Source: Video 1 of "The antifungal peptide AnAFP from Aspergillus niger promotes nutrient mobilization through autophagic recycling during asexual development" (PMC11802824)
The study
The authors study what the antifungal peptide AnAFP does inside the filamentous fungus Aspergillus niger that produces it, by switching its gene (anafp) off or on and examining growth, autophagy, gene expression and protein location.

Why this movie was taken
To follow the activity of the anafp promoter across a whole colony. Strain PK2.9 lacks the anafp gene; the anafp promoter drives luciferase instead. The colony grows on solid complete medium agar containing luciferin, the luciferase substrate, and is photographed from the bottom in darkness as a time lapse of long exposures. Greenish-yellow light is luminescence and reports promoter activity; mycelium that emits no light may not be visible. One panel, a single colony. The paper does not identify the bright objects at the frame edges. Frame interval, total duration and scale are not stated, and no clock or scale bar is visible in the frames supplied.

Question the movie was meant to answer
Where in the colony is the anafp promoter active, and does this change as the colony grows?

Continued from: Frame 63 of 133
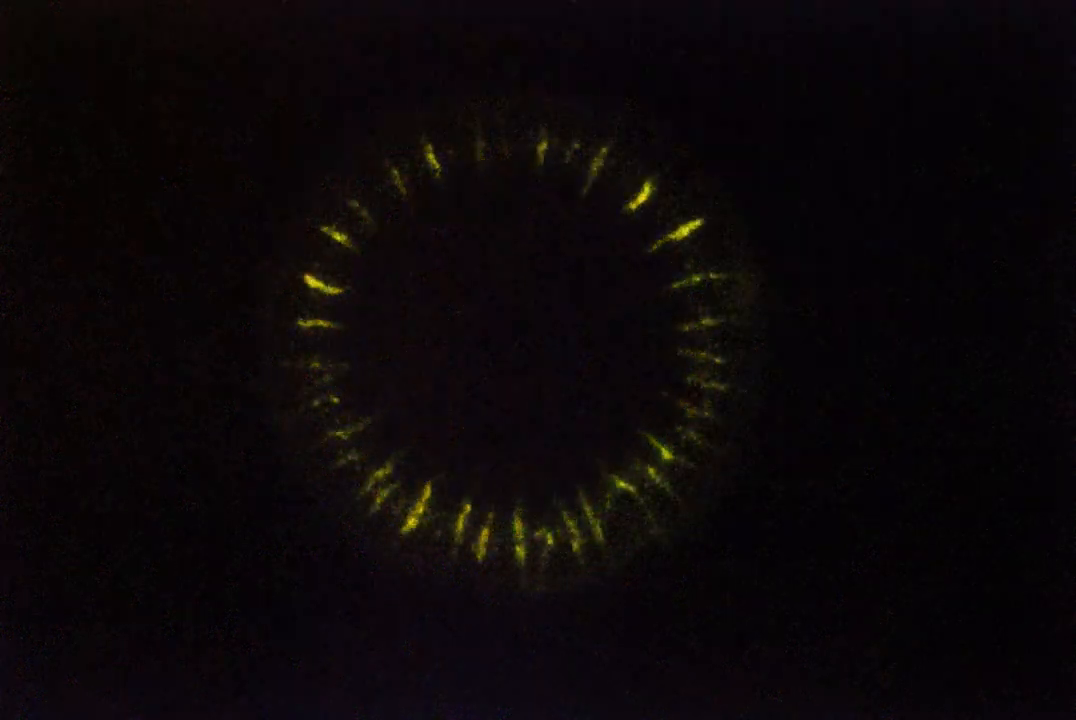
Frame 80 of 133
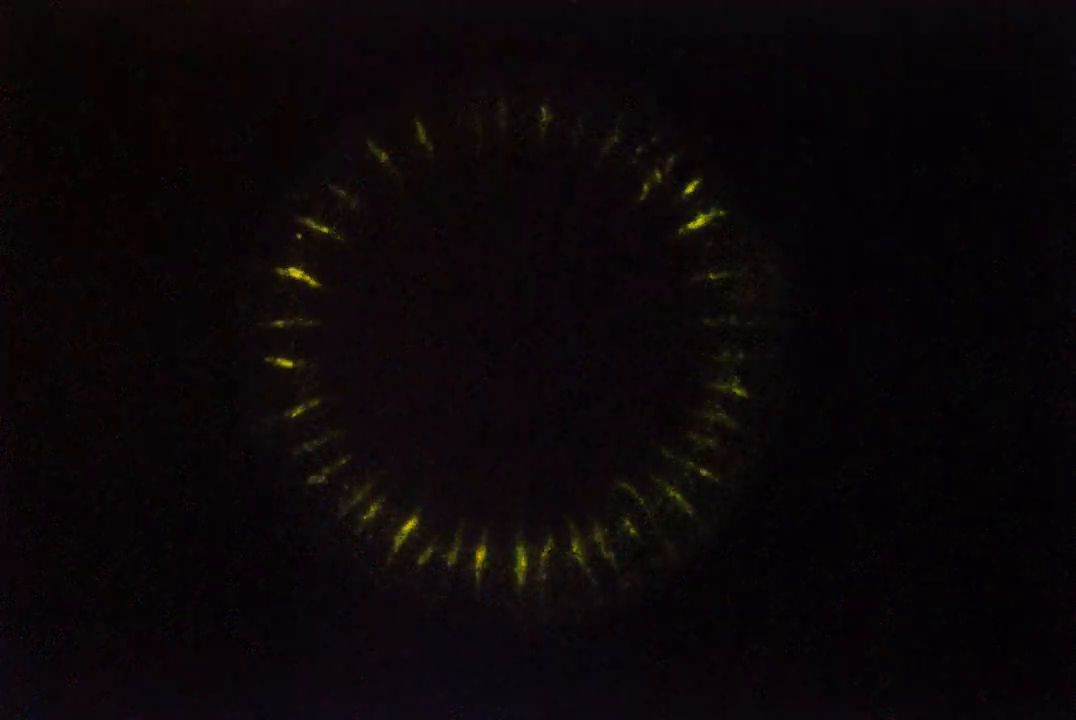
The colony has moved its promoter activity onto largely new ground. All around the ring, outer ends advance as inner ends fade, at a steady pace, so many spokes now lie mostly where mycelium was dim or dark at frame 63. That fits short-lived expression at a set stage behind the front, with luciferase signal lost soon afterward. The faint halo's outer limit also moves outward, as expected if the margin is still growing, though scatter could contribute.

Tracts change their output as they go. On the left flank, grainy patches gather into compact, brighter strands, so the dimming there at frame 63 was a phase, not a lasting decline. The new strand between the bottom spokes also persists. In the upper right, one bright spoke breaks into smaller strands while a separate bright spot appears farther out, perhaps as hyphal bundles branch. The top and much of the right flank stay weak, which suggests local differences in expression, hyphal density, or supply of luciferin, oxygen or ATP.

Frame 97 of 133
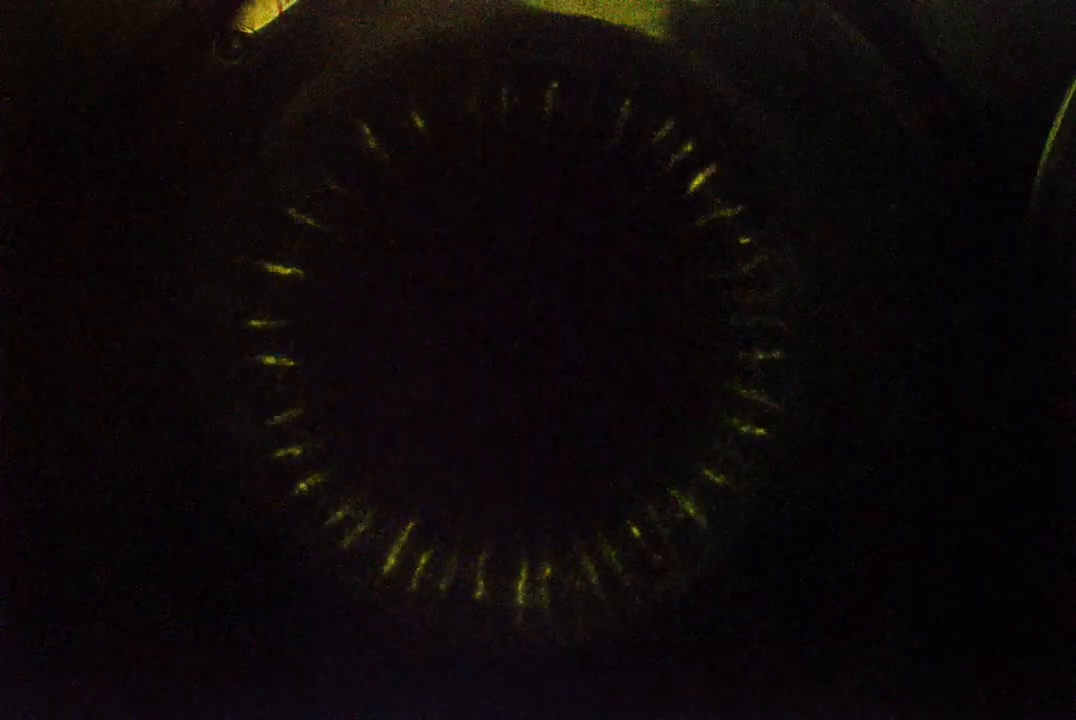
The colony carries promoter activity another step outward, but with weaker total output. Inner ends go dark around nearly the whole ring while outer ends light up, most clearly on the right flank, where two short strands now glow outside their former positions. The brightest bottom and left-flank spokes dim, whereas several lower-left strands brighten as they move outward, so output is becoming more evenly shared among tracts. Continued advance with falling output suggests that each new segment, on average, holds less expressing mycelium or expresses more weakly, though declining luciferin, oxygen or ATP remains possible; returning stray light also complicates brightness comparisons.

The upper right reorganises most. The isolated outer spot stretches into a radial strand while the bright spoke beside it fades, and the fragmented spoke nearby resolves into separate short strands farther out. An isolated active patch can therefore become a tract, perhaps as expression follows a hyphal bundle or branch outward. One upper-left strand nearly disappears, so some tracts weaken as others take over. The old centre stays dark, with no sign of reactivation there.

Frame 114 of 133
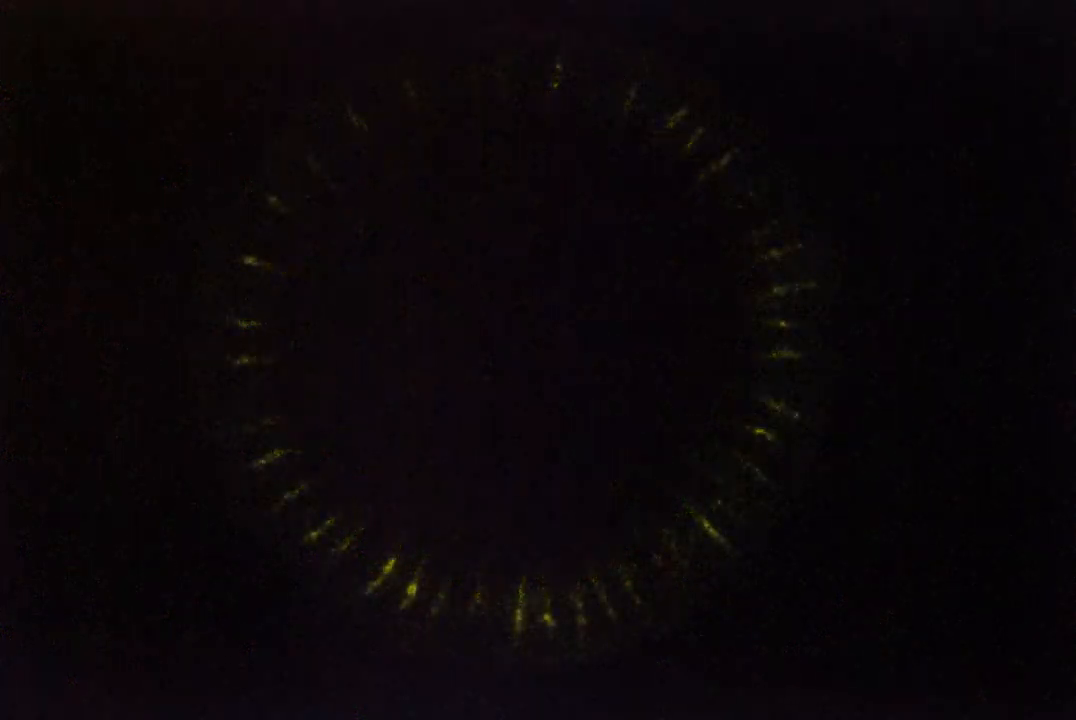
The colony keeps relaying *anafp* promoter activity outward, but the active segments are getting dimmer, while their typical length and the width of the zone stay about the same. Strands on the lower left show the sequence: their inner ends darken gradually while their outer parts stay lit and compact, leaving a wider dark centre. Left-flank and upper-left strands weaken most, as does the bright upper-right one. Fading begins while stray light is still present, so its later loss does not account for the decline. Lower expression in newer mycelium is likely, though falling luciferin, oxygen or ATP remains possible.

The decline is not uniform. Several separate strands now glow on the right flank, farther out than before, so its weakness at frame 80 was at least partly a delay. A lower-right strand roughly keeps its output as it shifts outward, and one bottom tract relights as a compact spot near its outer end. Onset therefore still responds to local conditions, probably through differences in hyphal density or nutrient supply, which luminescence alone cannot separate.

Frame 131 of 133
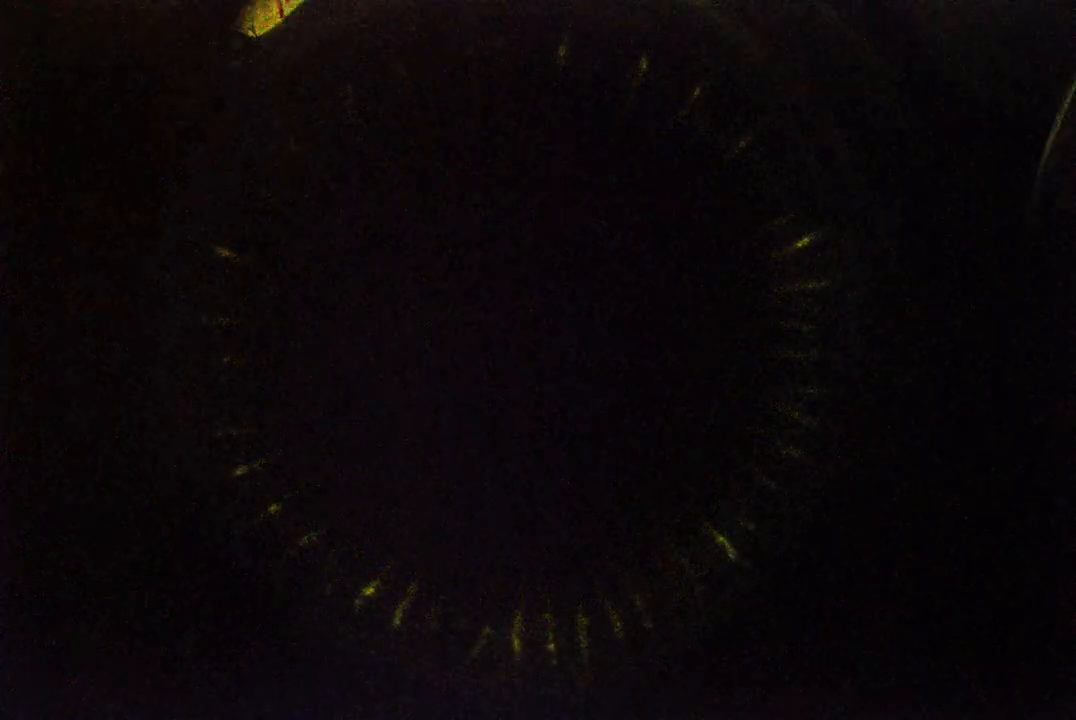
The colony ends much as it began: *anafp* promoter activity occupies a peripheral zone that moves outward as older mycelium goes dark, but the zone is now weak and made of separate strands about half as long as the first spokes. On the lower left, strands lose their inner ends gradually and shrink toward compact outer segments. A bottom tract goes dark where it was and relights farther out, again showing onset ahead and loss behind.

Sectors still differ. Upper-left strands almost disappear, and most right-flank strands thin to faint grains, so that flank's recovery was brief. One right-flank strand brightens while shifting outward, and a top strand brightens beyond its former position. The general dimming precedes the return of stray light, so glare did not cause it. Weaker expression or sparser active mycelium is likely, though shortage of luciferin, oxygen or ATP remains possible.

The old centre stays dark, favouring transient activity tied to mycelial age or local nutrients, although luminescence alone cannot prove promoter shutdown there.

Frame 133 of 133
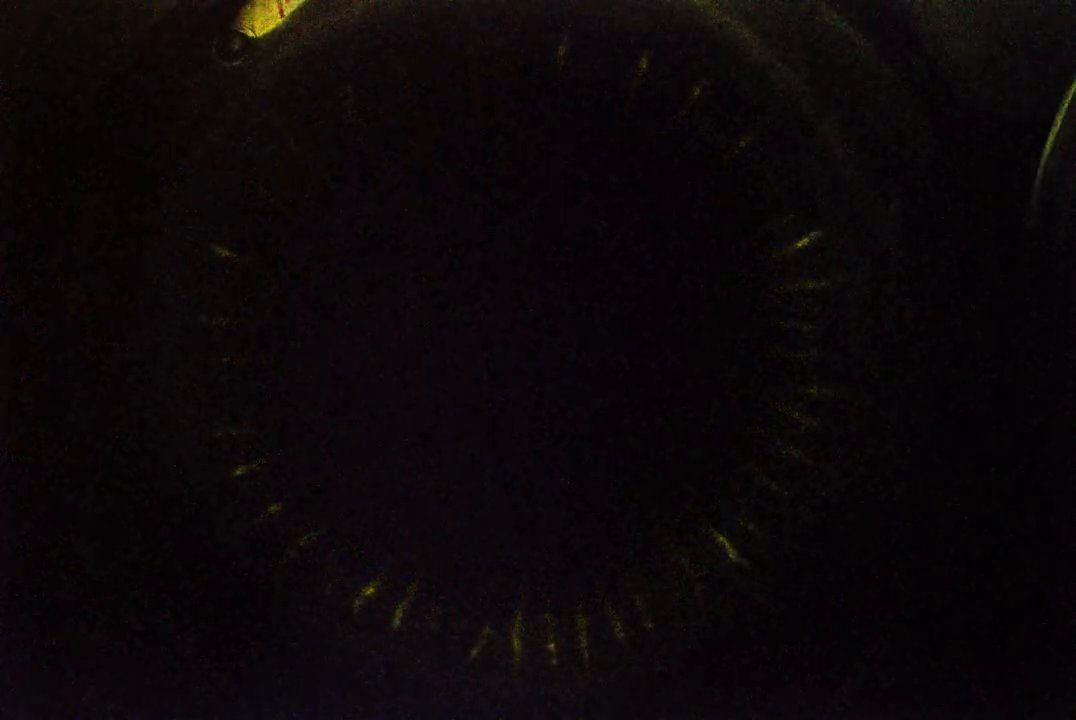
The colony changes little over these last two frames, as expected for a relay that unfolds over many frames. The luminous strands keep their positions around the dark centre, and a few dim slightly, most clearly at the top and upper right. The interval is too short to separate falling expression from loss of luciferin, oxygen or ATP.

The clearest gain is at the outer ends of the bright right-flank strand and the lower-right strand, which glow a little more strongly beyond their cores. Both tips had been gaining light steadily while the scene was still dark, so this is probably continued onset of promoter activity at the leading end of each tract. The new tips look paler than the cores, but faint strand ends also look pale in dark frames, so the tint does not show that they reflect light. Stray light also rises at the same time, so a small reflected part cannot be excluded.

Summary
An *Aspergillus niger* colony extends at hyphal tips, so mycelial age increases toward the centre. In this strain, which makes no AnAFP, luciferase reports *anafp* promoter activity. At frame 1 the colony emits from a broad, spoked ring around a dim centre, with a faint halo outside. By frames 26 and 46, light has drained from the ring's inner edge and appeared farther out, leaving separate radial strands. Luminous material does not travel; successive mycelial zones probably switch the promoter on as they mature, then lose signal as expression falls and luciferase decays. A given zone stays bright for roughly 20–30 frames. Total light falls at first, recovers to a second, lower maximum around frame 40, then declines to a small fraction of the start. By frame 97 the strands lie on new ground, and by frame 133 the ring is roughly three times its initial radius and weak. Neighbouring strands brighten, fade or fragment at different rates, so local conditions also matter. Carbon limitation is a plausible trigger, because in liquid culture this same strain raised its luminescence about 14-fold under carbon starvation (PMC5106034), but nutrients were not measured here. The frame interval is not stated. Stray light comes and goes about every 44–49 frames; if that is a daily rhythm, which is a guess, a frame is about half an hour and the movie nearly three days.

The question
The movie answers it partly. Where: light is strongest in a peripheral ring of radial strands, with a dim to dark interior. Change: the ring moves outward throughout, and is clearly displaced between frames 1, 26, 46, 97 and 133, while mycelium behind it goes dark and does not visibly relight. Frame 26, which lacks stray light, shows that the pattern is the colony's own.

Two points remain open. The halo's outer limit moves outward in parallel with the ring and its brightness does not simply follow the ring's, which suggests that the ring trails the growing edge by a fairly constant distance, but the true margin is never clearly visible. Darkness and late dimming could also reflect shortage of ATP, oxygen or luciferin, so promoter shutdown is likely but unproven. In xylose-grown colonies, *anafp* transcript was highest at the centre and lowest at the periphery (PMC5106034). The dark centre here may therefore reflect different age or medium, or a limit of the reporter.

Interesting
First, the ring and the halo limit both advance about 1.5 px per frame, the ring somewhat faster before frame 46 and steadily afterwards. Steady radial extension is typical of fungal colonies, and the constant spacing implies that strong activity follows the halo limit by roughly 40 frames (moderate confidence). Brightfield images of the margin alongside luminescence would test this.

Second, activity becomes concentrated in radial tracts, and new ones appear as the circumference grows: about 28 strands at frame 46 and 31–40 at frame 97, depending on the detection threshold. Branching may fill widening gaps with hyphal bundles, or neighbouring hyphae may differ in expression, as they do for other genes at the edge of *A. niger* colonies (PMC3245611). The tracts are certain; their cause is not. A constitutive luciferase strain and microscopy of strands and gaps would separate density from expression.

Third, output falls strongly after frame 40 while the ring keeps moving. Newer mycelium may express less, perhaps because the whole colony shares a changing medium, or luciferin may run out (low confidence in either). The earlier recovery argues against simple substrate run-down in the first third. Adding fresh luciferin late, with the constitutive control and *anafp*-driven luciferase transcript measurements by zone, would distinguish them.

